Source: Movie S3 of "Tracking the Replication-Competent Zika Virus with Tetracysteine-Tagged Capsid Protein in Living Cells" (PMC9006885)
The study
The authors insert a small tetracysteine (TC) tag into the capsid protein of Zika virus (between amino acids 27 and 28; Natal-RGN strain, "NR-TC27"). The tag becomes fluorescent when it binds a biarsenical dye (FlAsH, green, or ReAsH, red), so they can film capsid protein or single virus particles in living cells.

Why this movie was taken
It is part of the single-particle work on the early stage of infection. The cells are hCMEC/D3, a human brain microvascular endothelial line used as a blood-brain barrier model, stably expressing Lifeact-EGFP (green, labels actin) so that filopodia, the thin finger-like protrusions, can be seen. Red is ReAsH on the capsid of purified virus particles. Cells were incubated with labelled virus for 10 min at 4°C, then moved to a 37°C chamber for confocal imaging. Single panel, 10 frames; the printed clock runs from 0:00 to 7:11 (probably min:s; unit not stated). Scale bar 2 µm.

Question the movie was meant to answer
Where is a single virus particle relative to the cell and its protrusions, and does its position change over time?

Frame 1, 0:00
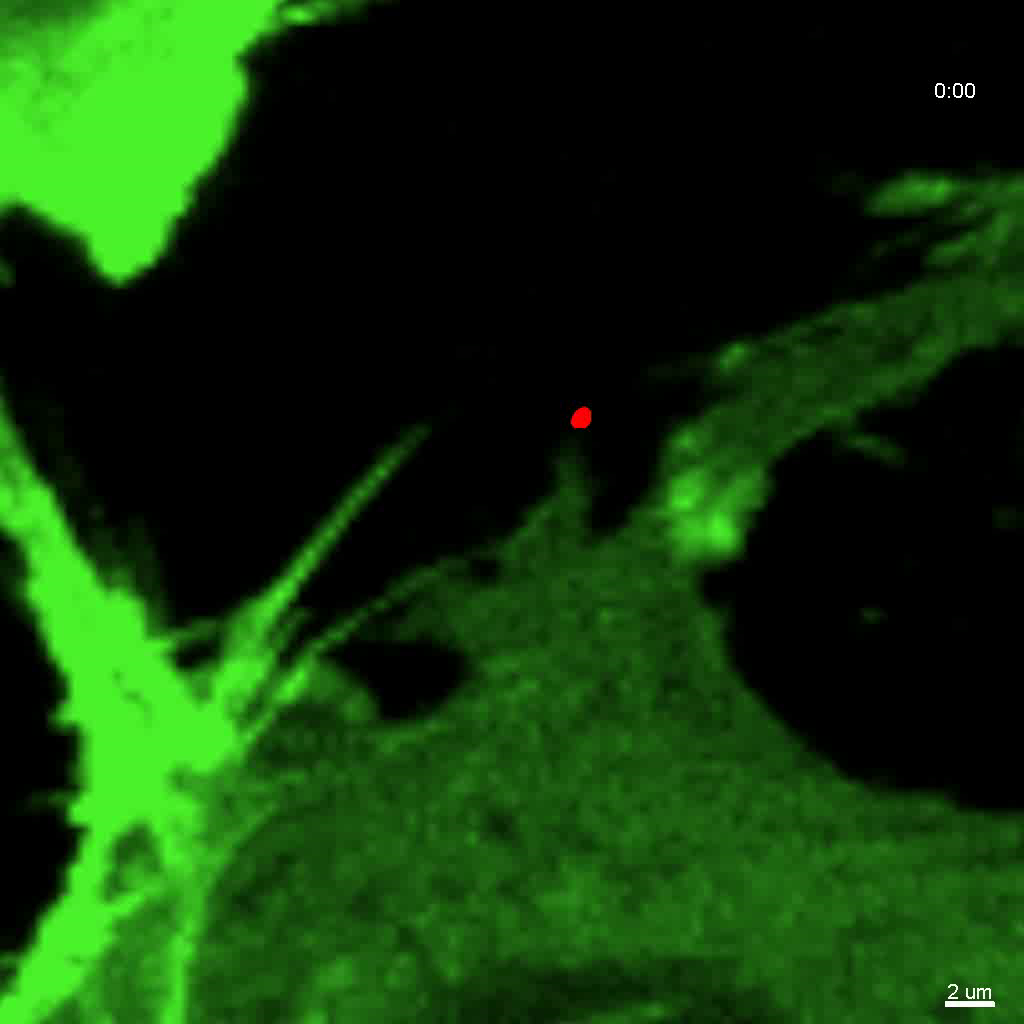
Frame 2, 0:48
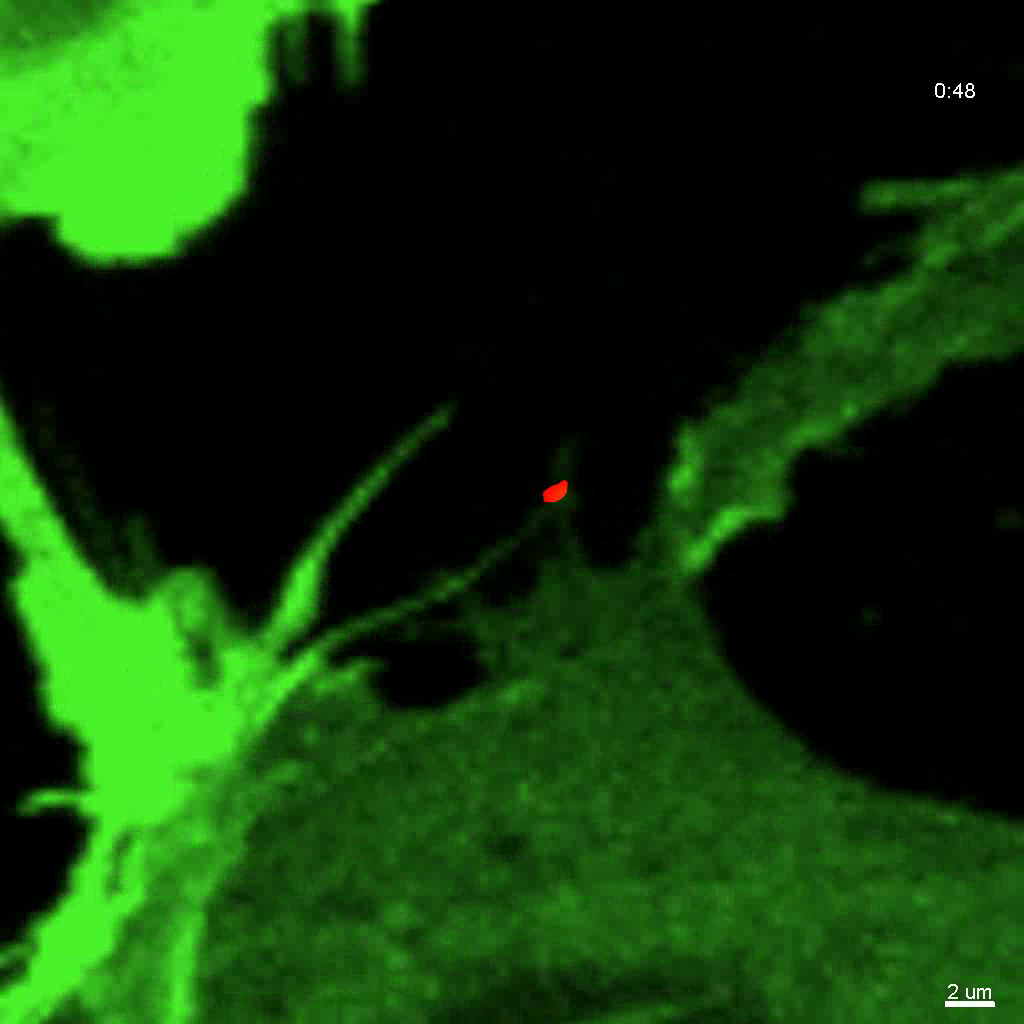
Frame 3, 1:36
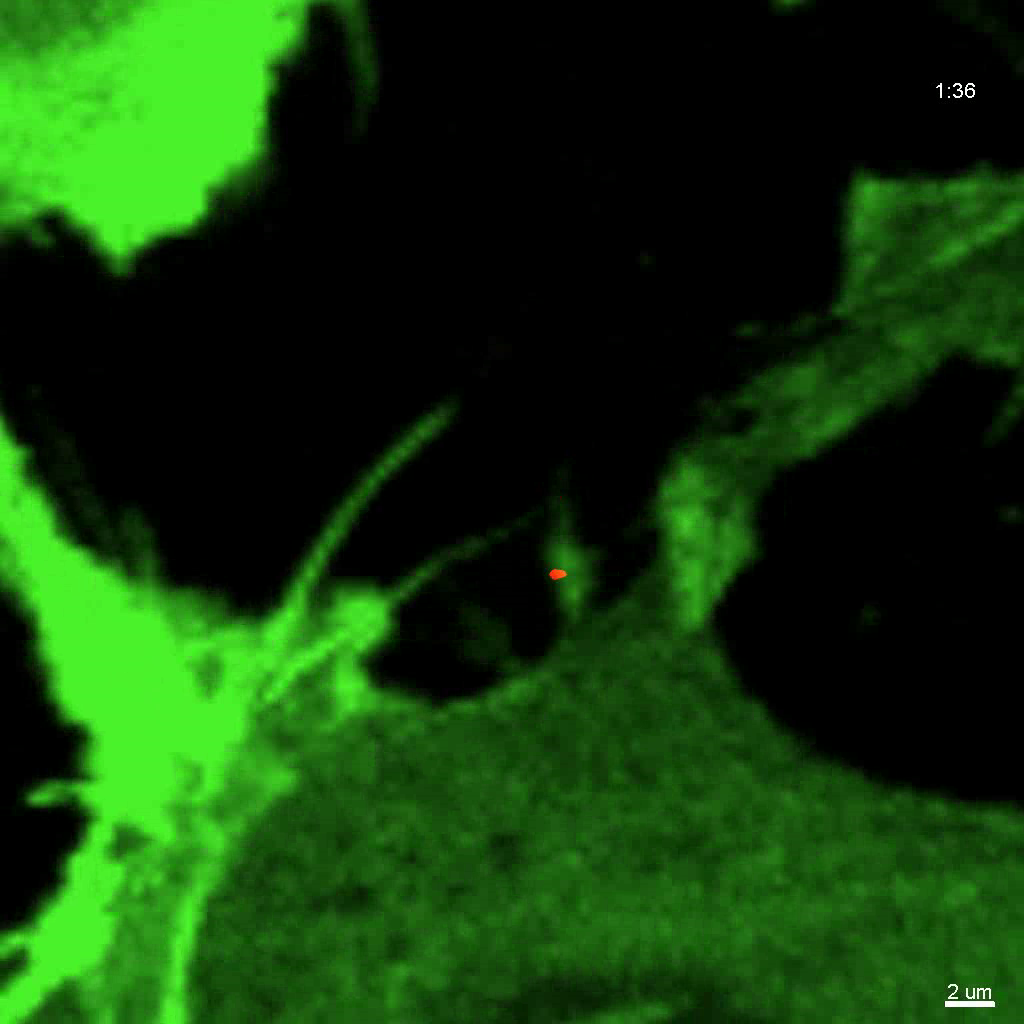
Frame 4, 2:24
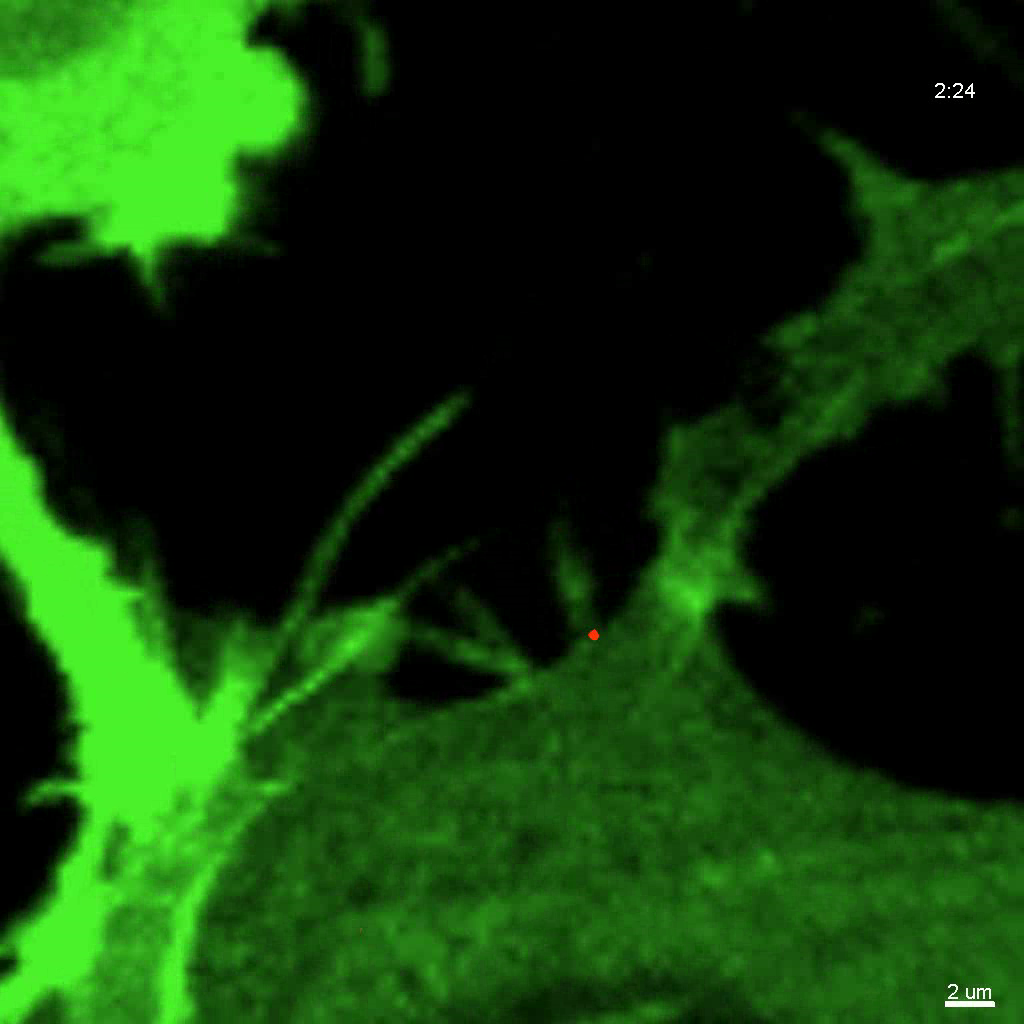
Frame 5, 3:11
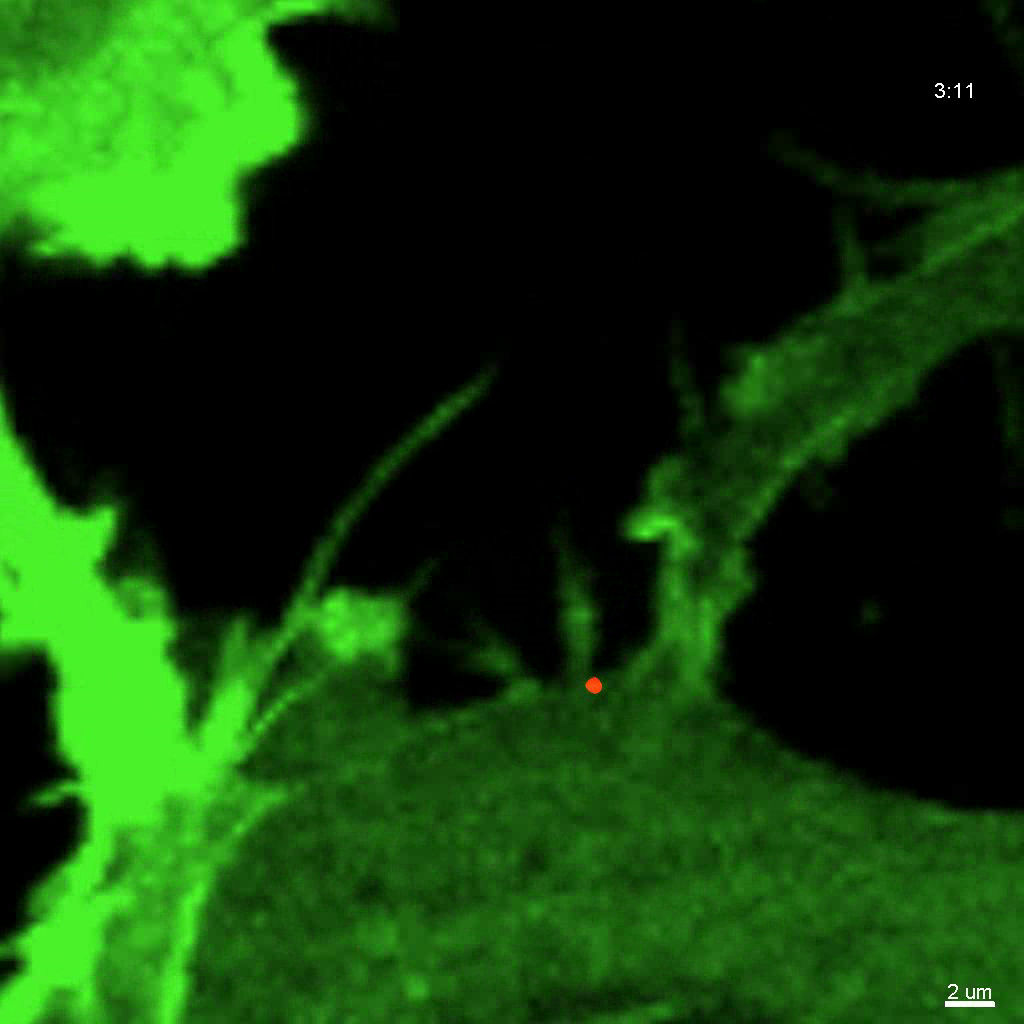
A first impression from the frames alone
Zika particle carried rootward along an endothelial protrusion, covering about 9 µm in three near-equal steps. Seen: the particle starts just beyond the visible tip, then lies on the shaft, then at the base. Each 48 s step is about 3 µm, and faint protrusion signal persists distal to it. Known: other viruses surf filopodia by receptor coupling to retrograde actin flow. Inference: directed, actin-coupled delivery is likely. The apparent speed (60-70 nm/s, if the clock is min:s) is faster than the average cited in the notes for papillomavirus surfing, so flow alone may not explain it. This is one particle with three steps.

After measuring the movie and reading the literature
Zika particle slides in along retracting cell protrusion
In one film, one labelled Zika particle travels about 9 µm from just beyond the visible tip of a thin cell protrusion to the cell edge in about two and a half minutes, but the edge and protrusion pull back at the same time, so its speed along the protrusion is ordinary for a surfing virus and the mechanism is untested.

The mechanism proposed by the first reader, actin-coupled delivery, cannot be tested here: there is one particle on one protrusion in one movie, sampled every 48 s, with no inhibitor, bead or filament marker. The other two single-particle movies show no visible protrusion beneath the particle.

What is seen is solid. A single ReAsH-labelled Zika particle, the only red object in frames 1-6, moves inward by 3.13, 3.29 and 2.82 µm between clock 0:00 and 2:24, without stage drift. It then slows and stays at the cell edge, with a small reversal. In the first frame it lies about 1 µm beyond the visible tip, so attachment there is inferred.

The reading changes once the cell is measured. The edge retreats 3.7-5.2 µm over the same steps, depending on definition, and the visible tip 3.0-3.5 µm. The second step coincides with the collapse of a triangular lamella. In the margin frame the steps become about 1.5, -0.2 and 2.1 µm, and in the tip frame 2.9, 1.3 and 1.3 µm. The near-equal steps are a laboratory-frame coincidence. Movement along the protrusion remains: 5.2-5.6 µm relative to the visible tip, or 2.2-2.3 µm/min.

The speed needs no special explanation. HPV-16 averages 2.2±0.8 µm/min in laboratory coordinates, and even the uncorrected 3.9 µm/min falls in the 1-5 µm/min cited for actin flow. Against flow coupling, a bright Lifeact density on the shaft moves at only about 20 nm/s while the particle makes 43-59 nm/s; that density later reverses, so it is a weak reference. Diffusion also survives: 6-10% of simulated particles reach the base in three inward steps, and dengue virus diffuses on cells. I put surfing plus retraction at about 55%, diffusion at 25%.

The source paper already reports the event. Fig. 6C shows every frame and plots the trajectory, and the text says Zika moved along filopodia before entry. Passage searches found no speed or retraction. Both components are known elsewhere: rabies virus arrives by surfing and by filopodial retraction, and HPV transport depends on actin flow. What is left is a caution about this one trajectory: much of it coincides with the cell pulling back.

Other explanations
1) One-dimensional diffusion along a retracting protrusion with capture at the base (about 25%). For: three inward steps arise by chance in 12.5% of free walks; D about 0.1 µm²/s gives 3 µm steps; 6% of simulations (10% with 23 nm/s drift) reach the base in three inward steps; dengue virus diffuses on the cell surface. Against: equal inward steps arise in 0.1%, but that test is post hoc and the equality vanishes in the cell frame. 2) Retraction alone (about 10%). For: rabies precedent; margin-relative step 2 is about zero. Against: particle ends 4.5-4.7 µm proximal to a tip it began beyond (thresholds 15-20); but attachment in frame 1 is unseen, and an undetected thin distal tip would lower this gain. 3) Focus change, particle exchange, or release and rebinding (about 7%). For: red area varies several-fold, 48 s gaps, frame 1 off the visible tip. Against: one red object per frame in frames 1-6. 4) Transport faster than actin flow (about 3%). For: faster than the Lifeact density. Against: speed lies within the published flow range. 5) Stage drift: excluded.

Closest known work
Nearest: PMC9006885, the source (opened by passages): the same event, with its trajectory plotted; differs only in giving no step sizes, speed or cell-frame correction. PMC4493577 (opened by passages): rabies virus in Vero cells by surfing along filopodia and by filopodial retraction; same two components, different virus and cell. PMC2518865 (opened by passages): HPV-16 on filopodia and retraction fibres, 2.2±0.8 µm/min, n=242, sensitive to actin-flow inhibitors; differs in virus, cell and having mechanism tested. PMC4785137 (opened by passages): review of virus surfing. PMC2592694 (opened by passages): dengue virus diffuses on the cell surface, supporting a rival. PMC6520844 and PMC2930870 (abstracts only): dengue with filopodia or actin/Rac1. Lehmann et al. 2005 not opened (a check failed). Left as new: only the measurement that a large part of this one trajectory coincides with cell retraction.

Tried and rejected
Stage drift (negligible). Red brightness as a depth or uncoating readout (saturated). Equal steps as a sign of constant speed (lost in the margin and tip frames). Unusual speed (within published range). Tip detection at thresholds 28 and 40 fails in frame 2 and at 40 in frame 7; stepwise tip values use thresholds 15-20. Margin definition matters (3.7 versus 5.0-5.2 µm). A control on the long left filopodium's tip failed: the tip was clipped by the analysis window in most frames, so whether other protrusions retract alike is unmeasured. Lifeact density as a flow marker (reverses in frames 7-9).

